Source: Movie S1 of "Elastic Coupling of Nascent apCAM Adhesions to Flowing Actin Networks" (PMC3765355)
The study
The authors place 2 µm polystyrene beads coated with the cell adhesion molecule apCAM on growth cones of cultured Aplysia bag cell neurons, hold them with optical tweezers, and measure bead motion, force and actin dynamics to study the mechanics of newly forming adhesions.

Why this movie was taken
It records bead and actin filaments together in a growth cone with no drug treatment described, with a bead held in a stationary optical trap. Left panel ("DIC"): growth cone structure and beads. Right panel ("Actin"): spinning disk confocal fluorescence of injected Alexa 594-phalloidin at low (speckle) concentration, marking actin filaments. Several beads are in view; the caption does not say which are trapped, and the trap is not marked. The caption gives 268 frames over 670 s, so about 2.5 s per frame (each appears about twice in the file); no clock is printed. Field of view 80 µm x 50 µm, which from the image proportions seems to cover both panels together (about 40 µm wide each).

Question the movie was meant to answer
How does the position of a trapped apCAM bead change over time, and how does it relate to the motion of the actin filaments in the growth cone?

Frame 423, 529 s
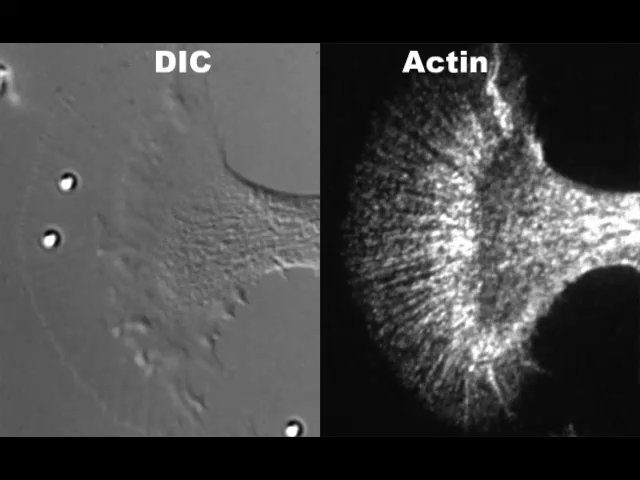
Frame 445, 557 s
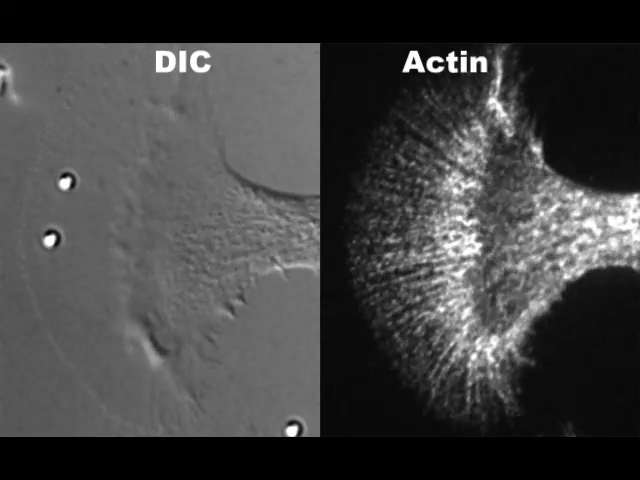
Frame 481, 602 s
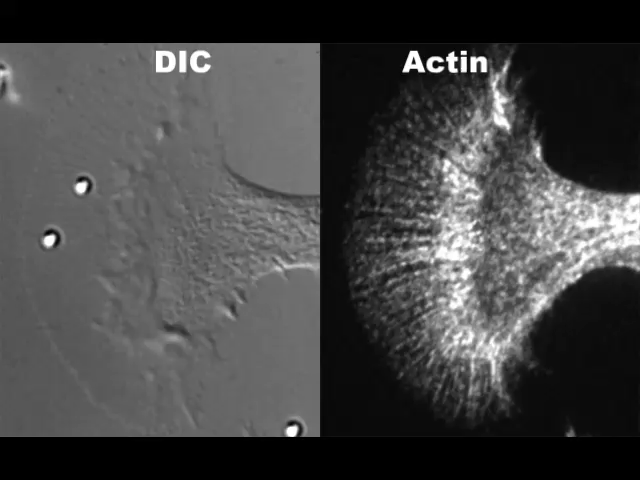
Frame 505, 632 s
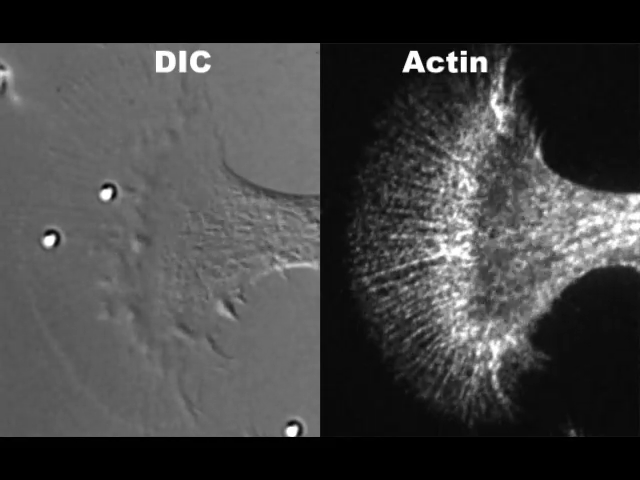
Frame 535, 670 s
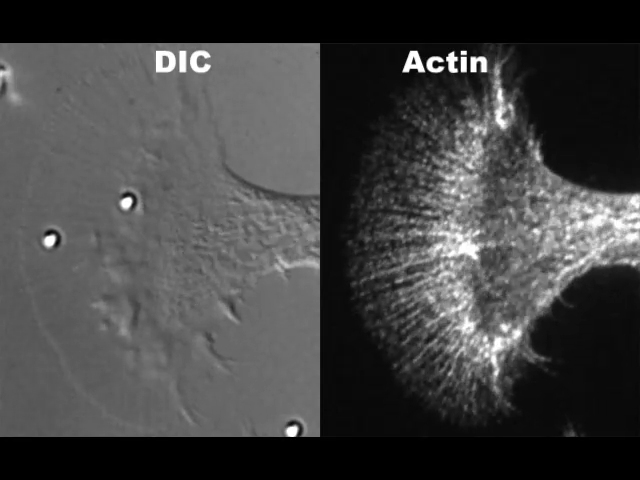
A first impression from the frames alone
After escape the bead outruns the actin by more than the last pull's lag seems to supply. Seen: the bead moves at about 9 µm/min from 592 to 612 s while nearby actin moves at 5.5-7 µm/min, then it settles to actin speed. Inference by arithmetic: the excess over about 20 s is close to 1 µm, whereas the lag visible during the last pull (about 0.7 µm of bead travel by 592 s against about 1 µm of actin travel from 582 s) is only a few tenths of a micrometre. Recoil of stretched linkages alone may therefore be insufficient. Local network compression released by escape, membrane tension, faster flow close to the bead, or a residual optical or hydrodynamic force could add to it. Recoil lasting many seconds would suggest a viscoelastic element rather than a simple elastic tether.

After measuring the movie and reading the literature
Bead catches up with actin after trap escape
In one escape, a trapped bead ran faster than the actin beneath it for about 17 seconds, which would repay the distance it had fallen behind if its bond had formed about five seconds before the bead visibly moved.

The key missing test comes first: whether the bead was already rolling before it visibly moved cannot be checked, because it carries no marker. All that follows about the escape rests on one event.

The observation holds. From 592.5 to 610 s the upper bead travels at 9.0 um/min while actin in five windows around it moves at 6.2 (6.65 beneath it), a gain of 0.7-0.8 um. It then drops to 5.4, slightly below actin at 6.0. Two trackers agree and the other beads stay still.

The inference that recoil cannot supply this gain is weaker. It starts the account when the bead centre first moves. From 580 s the bead is 0.34 um behind at escape and ends 0.45 um ahead; from 575 s, just after the last break, it is 0.77 um behind and ends level. Using actin ahead of the bead alone, 0.28 um of overshoot remains even then. The paper shows that coupled beads first rotate without translating, in one example for about 8 s, so five hidden seconds are plausible but not demonstrated here.

The authors already report the jump and the catch-up, and Fig 1D very probably plots this event, with the bead regaining its actin line over 10-20 s.

What remains is timing. The paper's release recoils take about a second. Here the 10 s excess is still 0.42 um at 600-610 s, when the bead is about 2 um out and trap force should be gone; later deviations stay within about 0.17 um. Support elsewhere is thin. In Movie S2, 9 of 14 tracked releases ran faster over the next 9.8 s than later, a mean ratio of 1.13, but 5 did not, and the excess does not follow jump size. The usable escape in Movie S6 has no long tail.

One measurement favours a different cause: actin under the bead reached its highest speed in that position's record at 596-602 s. The speckle match was poor then, and actin was back to ordinary speed while the bead still ran fast, so this does not explain 603-610 s.

Best reading: catch-up of a stretched linkage, possibly with a slow component or a brief outside pull. Cause is untested. Releases at known load, with fast imaging and a rolling marker, would decide.

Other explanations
1. A slow viscoelastic element added to the spring, as a contributor about 25%. For: excess at 600-610 s; 9 of 14 S2 releases, and S2 speed does not fall further later on (5.19 then 5.20 um/min), so a flow gradient is not needed there. Against: 5 of 14 do not show it; early against first late half p = 0.07; excess does not follow jump size (rho 0.35, p = 0.21, n = 14; -0.02, n = 12), as loading would predict; S6 lacks it.
2. Faster actin close to the bead, as a contributor about 15%. For: 7.8 um/min at 596-602 s is the highest value in the whole record at that fixed position and is not seen in most other windows. Against: poor speckle match then; on-bead actin is back to 5.3-5.9 while the bead moves at 8.7-9.3. The surges of 7.6-8.3 at 6 of 10 positions all fall at 338 s and may be a timing irregularity, so they are a weak control.
3. A pull by a dorsal structure or a change of filament track at 600-610 s, about 15%. For: the bead path is steeper than the flow. Against: no contact seen.
4. Residual optical or hydrodynamic push, about 3%: other beads still.
5. Tracking or stage artefact: excluded at this size.
These can coexist with recoil.

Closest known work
PMC3765355 (opened, source): same jump, catch-up, micrometre stretch and rolling before translation; it treats the transient as about a second and does not discuss an excess lasting many seconds. PMC6946565 (opened, passages): N-cadherin beads escape a trap on growth cones and then move at 0.12 um/s, close to actin flow; no recoil balance in the passages read. PMC5299216 (opened, word search only, no match): trapped poly-lysine beads on lamellipodia. PMC3556026 (abstract only): multi-trap force mapping. What is left as new is only the possible slow tail, in one event.

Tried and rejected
Stage drift and laser-off; tracker error; lag bias in flow; panel misregistration; an actin structure travelling with the bead (none evident). My first S2 sample used 12 of 19 release marks and gave ratio 1.20, 10 of 12 above 1. Redone without choosing by speed: 14 of 19 (2 tracking failures, 3 too short), ratio 1.13, 9 of 14; the larger sample is used. Not possible: rolling of this bead (no marker), trap force (no calibration in the movie), a decay fit (one event at 2.5 s).

